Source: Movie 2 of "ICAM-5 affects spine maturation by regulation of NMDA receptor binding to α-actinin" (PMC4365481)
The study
The authors use cultured mouse hippocampal and cortical neurons, wild type or lacking the adhesion molecule ICAM-5, to study how ICAM-5, NMDA receptors and the actin-crosslinking protein α-actinin relate to one another during dendritic spine development.

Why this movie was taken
To follow α-actinin in living neurons around NMDA receptor activation. Wild-type hippocampal neurons were transfected at 11 days in vitro with α-actinin fused to the far-red protein mKATE (shown in white) and filmed the next day by confocal microscopy (63× objective, 37°C). NMDA (20 µM) was added, imaging restarted about 5 min later, and the same neuron was filmed for 20 min. Single panel, 24 frames; frame interval not stated, no printed clock or scale bar. The slanted black corner at upper left contains no image.

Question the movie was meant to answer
Does the distribution or movement of α-actinin in dendrites and their protrusions change during NMDA treatment, and if so, where and how?

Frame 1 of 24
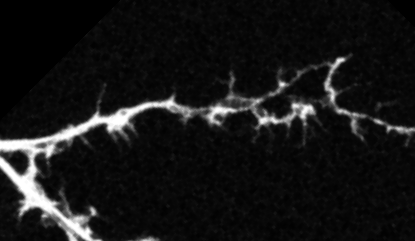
A young wild-type hippocampal neuron, 12 days in culture and now exposed to NMDA for about 5 min, is still building its dendritic protrusions, and α-actinin–mKATE reports where this actin crosslinker sits. The paper's matched film follows the same dendrites for 10 min before NMDA, so this frame can be compared with a resting state. α-Actinin is an antiparallel dimer that bundles actin filaments; from other work, it also binds NMDA receptor subunits and the cytoplasmic tail of ICAM-5, an adhesion molecule that helps maintain dendritic filopodia. Calcium entering through NMDA receptors lets calmodulin displace α-actinin from the receptor [PMC13511340], and NMDA can trigger ICAM-5 shedding within minutes [PMC3699500]. Calcium may also loosen actin binding by some isoforms, but neuronal α-actinin-2 is calcium-insensitive [PMC4090192]. The experiment asks whether receptor activation redistributes α-actinin.

At this moment α-actinin fills the thick dendrites, where the signal is saturated and partly reflects simple volume. Most protrusions are slender and headless, with shafts fainter than their bases; α-actinin-2 overexpression can itself favour that form [PMC4090192]. Several arise in groups from broad, α-actinin-rich patches, probably actin-dense, veil-like expansions. A compact α-actinin node sits at the base of a bent filopodium on the upper distal branch, and a long, tapered protrusion hangs from the distal branch beyond the upright segment. The main patches, the node and most protrusion sites were already present before NMDA.

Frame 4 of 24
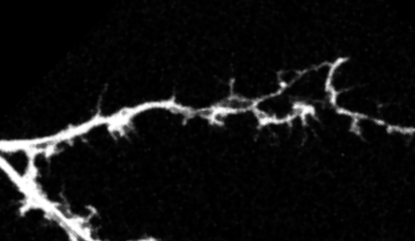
The neuron is remodelling its thin protrusions while the dendritic scaffold holds still. Along the lower side of the main dendrite, several filopodia shorten step by step: one isolated filopodium shrinks to a stub, and the group on the broad α-actinin-rich patch draws back toward its base. On the distal branch beyond the upright segment, the long, tapered protrusion loses about a quarter of its reach and thickens around its stem. Net retraction means that actin assembly at the tip has fallen behind rearward flow and disassembly; α-actinin probably leaves with a shrinking bundle, or is gathered into the stem as the protrusion broadens.

The behaviour is local rather than a uniform collapse. A filopodium above the mid-dendrite sends out a thin extension, then loses most of it by the latest frame, while the long one nearer the thick shaft persists. A blunt-tipped protrusion on the lower dendrite bends into a hook. The α-actinin-rich patches stay in place, and no new bright heads appear.

The latest frame is displayed with stronger contrast, so faint tips may be partly lost from view, but the stubs had begun shortening earlier. Filopodia on this neuron also shortened and regrew before NMDA, so ordinary turnover can explain most of this. The distal protrusion had kept its length until then, which makes its retraction a better candidate for an NMDA effect, though still a single case.

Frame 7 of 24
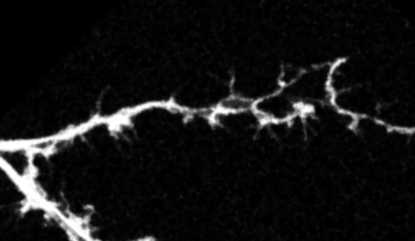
The neuron's filopodia now regrow as well as shrink, so the retraction noted earlier was not the start of a steady collapse. Thin processes re-emerge from the broad α-actinin-rich patch on the main dendrite, and a small filopodium just proximal to it lengthens. Above the mid-dendrite, the filopodium that had lost its extension grows again, with a faint side branch along the way. On the upper distal branch, a bent protrusion straightens upright from its bright base. Background is also brighter in frame 6, so some faint tips may simply be easier to see, but the straightening is a real change of shape.

The protrusion on the distal branch beyond the upright segment is the exception: it does not regrow its tapered end and stays short and broad, as if its bundle had given way to a small veil.

At the end of the short distal side branch, the curled, α-actinin-rich expansion condenses into a compact mass that still bears filopodia. Its actin network is probably folding or contracting, carrying the crosslinker with it; thicker local volume could look the same. New fingers remain faint relative to their bases, and no spine heads form, so α-actinin shows no general shift into protrusions.

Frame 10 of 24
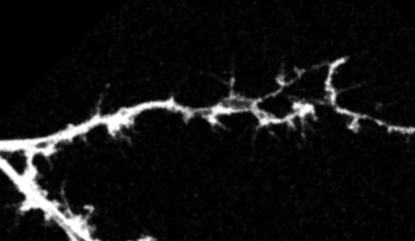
The neuron keeps trading one protrusion for another, and a pre-existing α-actinin node spreads into a short protrusion as it thickens. On the thin upper distal branch, the filopodium that had stood upright shortens and widens above its bright base into a compact knob with only a faint tip. The total α-actinin signal at the site hardly changes, so the crosslinker is probably rearranged within a shortening, folding bundle rather than newly recruited. A little farther along, a swelling on the same branch gives rise to a small forked protrusion. Nothing yet shows that the knob is a spine head or synaptic; the same site also carried a node of similar strength before NMDA.

Elsewhere, the filopodium above the mid-dendrite extends a thin tip and a clearer side branch, while the small filopodium proximal to the main α-actinin-rich patch, which had recently lengthened, shrinks to a stub. The mass on the short side branch stays dense but puts out thicker, blunter fingers. The shortened protrusion beyond the upright segment remains a broad, small veil. Shafts and broad patches keep their strong signal, though saturation there could hide modest loss. Redistribution of α-actinin therefore appears local, and NMDA's contribution remains unresolved.

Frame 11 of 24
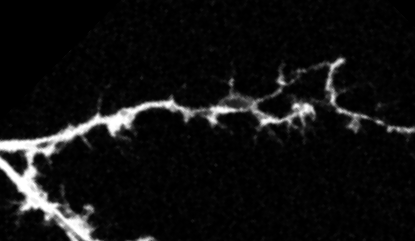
The neuron reshapes the knob on the upper distal branch within one frame without removing its α-actinin. The knob draws out into a tapered, upright protrusion, with the crosslinker still strongest at its base and the total signal at the site almost unchanged. The bundle has therefore probably unfolded or stretched, not disassembled. This fits a standing, flexible actin node better than a spine head that formed and was lost. Farther along the same branch, the small forked protrusion sinks back to a slight swelling.

Growth and loss remain uncoordinated between neighbours. The stub proximal to the main α-actinin-rich patch regrows into a slender filopodium, while the filopodium above the mid-dendrite loses most of its thin tip and keeps a short, blunt stump. The mass on the short side branch opens into curled lobes with darker gaps, as if its actin network were unfolding. α-Actinin apparently follows these local rearrangements, with no visible shift from shafts into protrusions; NMDA's role remains open.

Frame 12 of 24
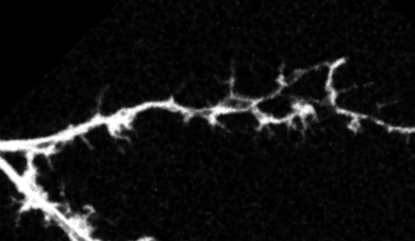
The neuron extends thin filopodia again while its wider actin sheets stay nearly in place. Above the mid-dendrite, the stump that had just lost its tip sends out a long, faint extension, so this filopodium keeps cycling and its loss was not lasting. The thin sheet near its base, bounded by α-actinin-rich edges, keeps its outline, so the tip can grow and shrink without its base advancing or withdrawing. Fine filopodia near the distal upright segment also become longer or clearer, whereas faint ones beneath the short side branch mostly fade or shorten.

On the upper distal branch, the protrusion regains a blocky, α-actinin-rich base under a thin tip, and the swelling beyond it spreads into a small veil. The mass on the side branch partly closes its gaps, reversing its unfolding.

α-Actinin stays strongest at bases and broad patches, with new tips faint. Motility has plainly not stopped under NMDA, and before NMDA the same dendrites turned over their protrusions in much the same way.

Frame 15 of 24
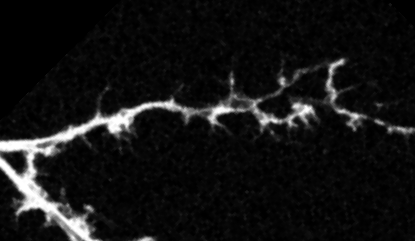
The neuron removes some filopodia while strengthening others, and α-actinin appears to follow the actin that stays. Beneath the main dendrite, near its junction with the thicker one, a filopodium disappears within one frame and stays gone. The hooked protrusion on the lower dendrite draws in and blunts. Beyond the upright segment, the veil left by the retracting protrusion collapses to a small, forked stub. Nearby on the lower dendrite, another thin filopodium lengthens for two frames and then fades, while an arm on the opposite side becomes longer and denser.

Above the mid-dendrite, the cycling filopodium loses most of its faint tip and side nub, and α-actinin builds up in its outer half, leaving a fainter stalk below. The actin there is probably more tightly crosslinked, or the process thicker. The sheet at its base brightens and thins from frame to frame with no lasting change.

On the upper distal branch, the knob rounds up again under a faint tip. Its total signal stays near its earlier level, so this is another change of shape at a standing node and not clear evidence of a forming spine head. No dendrite-wide shift appears that could be assigned to NMDA.

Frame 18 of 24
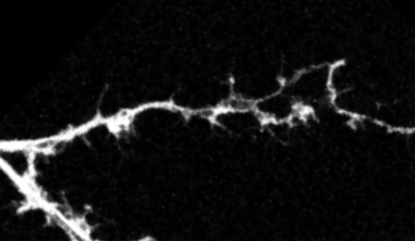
The neuron now concentrates α-actinin toward the end of a filopodium, a pattern that earlier frames mostly lacked. The cycling filopodium above the mid-dendrite shortens slightly, and the build-up in its outer half tightens into a small, bright bulb while the stalk stays as faint as before. Because the stalk does not lose signal, the bulb has gained crosslinker or volume and has not simply drawn it from the stalk. A branched or crosslinked actin node, as a forming spine head would hold, is one explanation; a folded or swollen tip could look the same, and no synaptic marker is present. In other work, α-actinin-2 is needed for headless protrusions to mature into mushroom spines [PMC4090192], and its association with CaMKII rises within minutes of NMDA receptor activation [PMC10484527].

The knob on the upper distal branch stays compact under a thin tip, at its usual strength. The sheet below the bulbed filopodium fills with α-actinin and then partly thins. The side-branch mass draws in its fingers and becomes compact again, while a faint filopodium beneath that branch lengthens. Accumulation is therefore confined mainly to one filopodium. It held no such bulb in the 10 min before NMDA, which allows a role for NMDA, but a bright-based protrusion elsewhere on the same neuron already did.

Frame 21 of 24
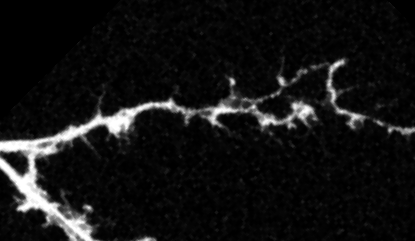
The neuron maintains its α-actinin-rich bulb while thin filopodia around it keep turning over. Above the mid-dendrite, the bulb dips briefly but stays brighter than its stalk in every frame, so it has lasted several minutes rather than appearing as a flicker. Crosslinked actin is probably being retained there, as in an early spine head, but a receptor or synaptic marker would be needed to show that. The knob on the upper distal branch loosens for two frames and then tightens again, ending with a longer, clearer tip. Its total signal barely changes, so this older node is being reshaped, not built up as the bulb was.

Elsewhere, the small filopodium proximal to the main α-actinin-rich patch shrinks and fades, then regrows longer and straighter than before. The long filopodium nearer the thick shaft ends with a faint fork, probably a newly branched tip. Beneath the junction of the two thick dendrites, a faint veil pushes out and withdraws within a frame or two. The stub beyond the upright segment stays short.

Local stability and rapid turnover therefore coexist during NMDA exposure, with no dendrite-wide α-actinin shift.

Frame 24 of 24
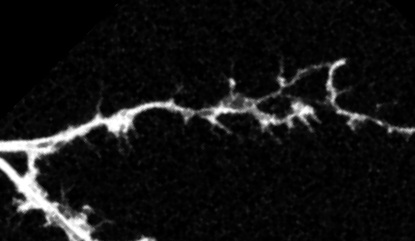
The neuron ends the film still remodelling, with its α-actinin bulb in place while thin processes turn over around it. Above the mid-dendrite, the bulb stays compact on its stalk and ends with a faint thread beyond it, so it has not become a purely rounded spine head. Its signal is now nearly twice that of the same stretch of filopodium early in the film, while the stalk is little changed. At its base, the sheet spreads into a broader, faintly labelled dome, probably a lamella pushed outward by branched actin. The knob on the upper distal branch keeps its α-actinin under a thin tip, with only small changes of outline, so it remains the standing node it has been throughout.

The side-branch mass sends out clearer fingers, and the process beneath the mid-dendrite lengthens and labels more strongly. The long filopodium nearer the thick shaft loses its fork, the small one proximal to the main patch fades, and a thin one on the lower dendrite ends faintly forked. The protrusion beyond the upright segment, long at the start, remains a stub.

Across the film, α-actinin is rearranged locally, without an obvious dendrite-wide shift. Against the same neuron before NMDA, the bulb and the lost distal protrusion stand out; the rest resembles resting turnover.

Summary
The neuron builds and removes dendritic protrusions through continual actin turnover, and α-actinin, which crosslinks actin filaments, marks where those networks are dense. With 24 frames over the stated 20 min, each lasts about 50 s. Throughout, the dendrite shafts and broad patches keep their strong signal, while most filopodia change independently of one another. Several shorten by frame 4 (about 3 min), then some regrow by frame 7 (5 min). One protrusion, beyond the upright distal segment, follows a single course: its tapered end retracts by frame 5 (4 min), it broadens into a small veil, and it collapses to a stub by frame 15 (12 min) without regrowing. A knob on the upper distal branch folds, draws out and rounds up again with nearly constant total α-actinin, so it is a standing node. Above the mid-dendrite, α-actinin builds up in the outer half of a cycling filopodium from about frame 15 and forms a bulb on a fainter stalk by frame 18 (15 min). The bulb lasts to frame 24, by then nearly twice as bright as that stretch early on, while the sheet at its base spreads into a dome. The local actin network probably retains α-actinin where it is stable and releases it where it disassembles.

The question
Α-Actinin does redistribute during NMDA, but locally. The paper's film of the same neuron in the 10 min before NMDA shows the same patches, sheet, knob and hooked protrusion, and filopodia turning over at a similar pace: about 13% of labelled area changes per frame before and 14% during NMDA, an approximate measure. Most of the motion here is therefore resting behaviour. Two changes stand out. The filopodium that gains the bulb had no such bulb before NMDA, and its stalk does not dim as the bulb brightens. The distal protrusion, present throughout the earlier film, is lost. The order fits an NMDA effect, but these are two sites in one neuron, with no vehicle control, a gap of some minutes, and no volume marker. A compact α-actinin node with a tail existed before NMDA, so such nodes do not require it. No dendrite-wide shift from shafts to protrusions is visible, though saturated shafts could hide a modest one. The knockout films show a different neuron, so they cannot be compared site by site.

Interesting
First, the bulb forms on an existing filopodium after repeated extension and retraction, and a faint thread projects beyond it. This could be an early filopodium-to-spine conversion; in other work, α-actinin-2 is needed for that step [PMC4090192], and its association with CaMKII rises within minutes of NMDA receptor activation [PMC10484527]. Confidence is high for local accumulation of signal, low for a spine. Co-imaging PSD-95, a presynaptic marker and a cell fill for longer would test it.

Second, the distal protrusion shortens, broadens and then collapses, while the bulb grows on another branch. NMDA may stabilise actin in some protrusions and dismantle it in others, perhaps according to whether they contact an axon. Confidence is high for the opposite fates, low for the cause. Many neurons filmed with vehicle or an NMDA receptor blocker, plus an axon label, would test it.

Third, filopodia keep emerging from the same α-actinin-rich patches, before and during NMDA, although individual ones disappear. These patches may be lasting actin-assembly sites, possibly anchored by adhesion. Confidence is moderate for repeated use, low for the mechanism. Mapping emergence sites against α-actinin/volume ratio and ICAM-5, then depleting α-actinin, would test it.

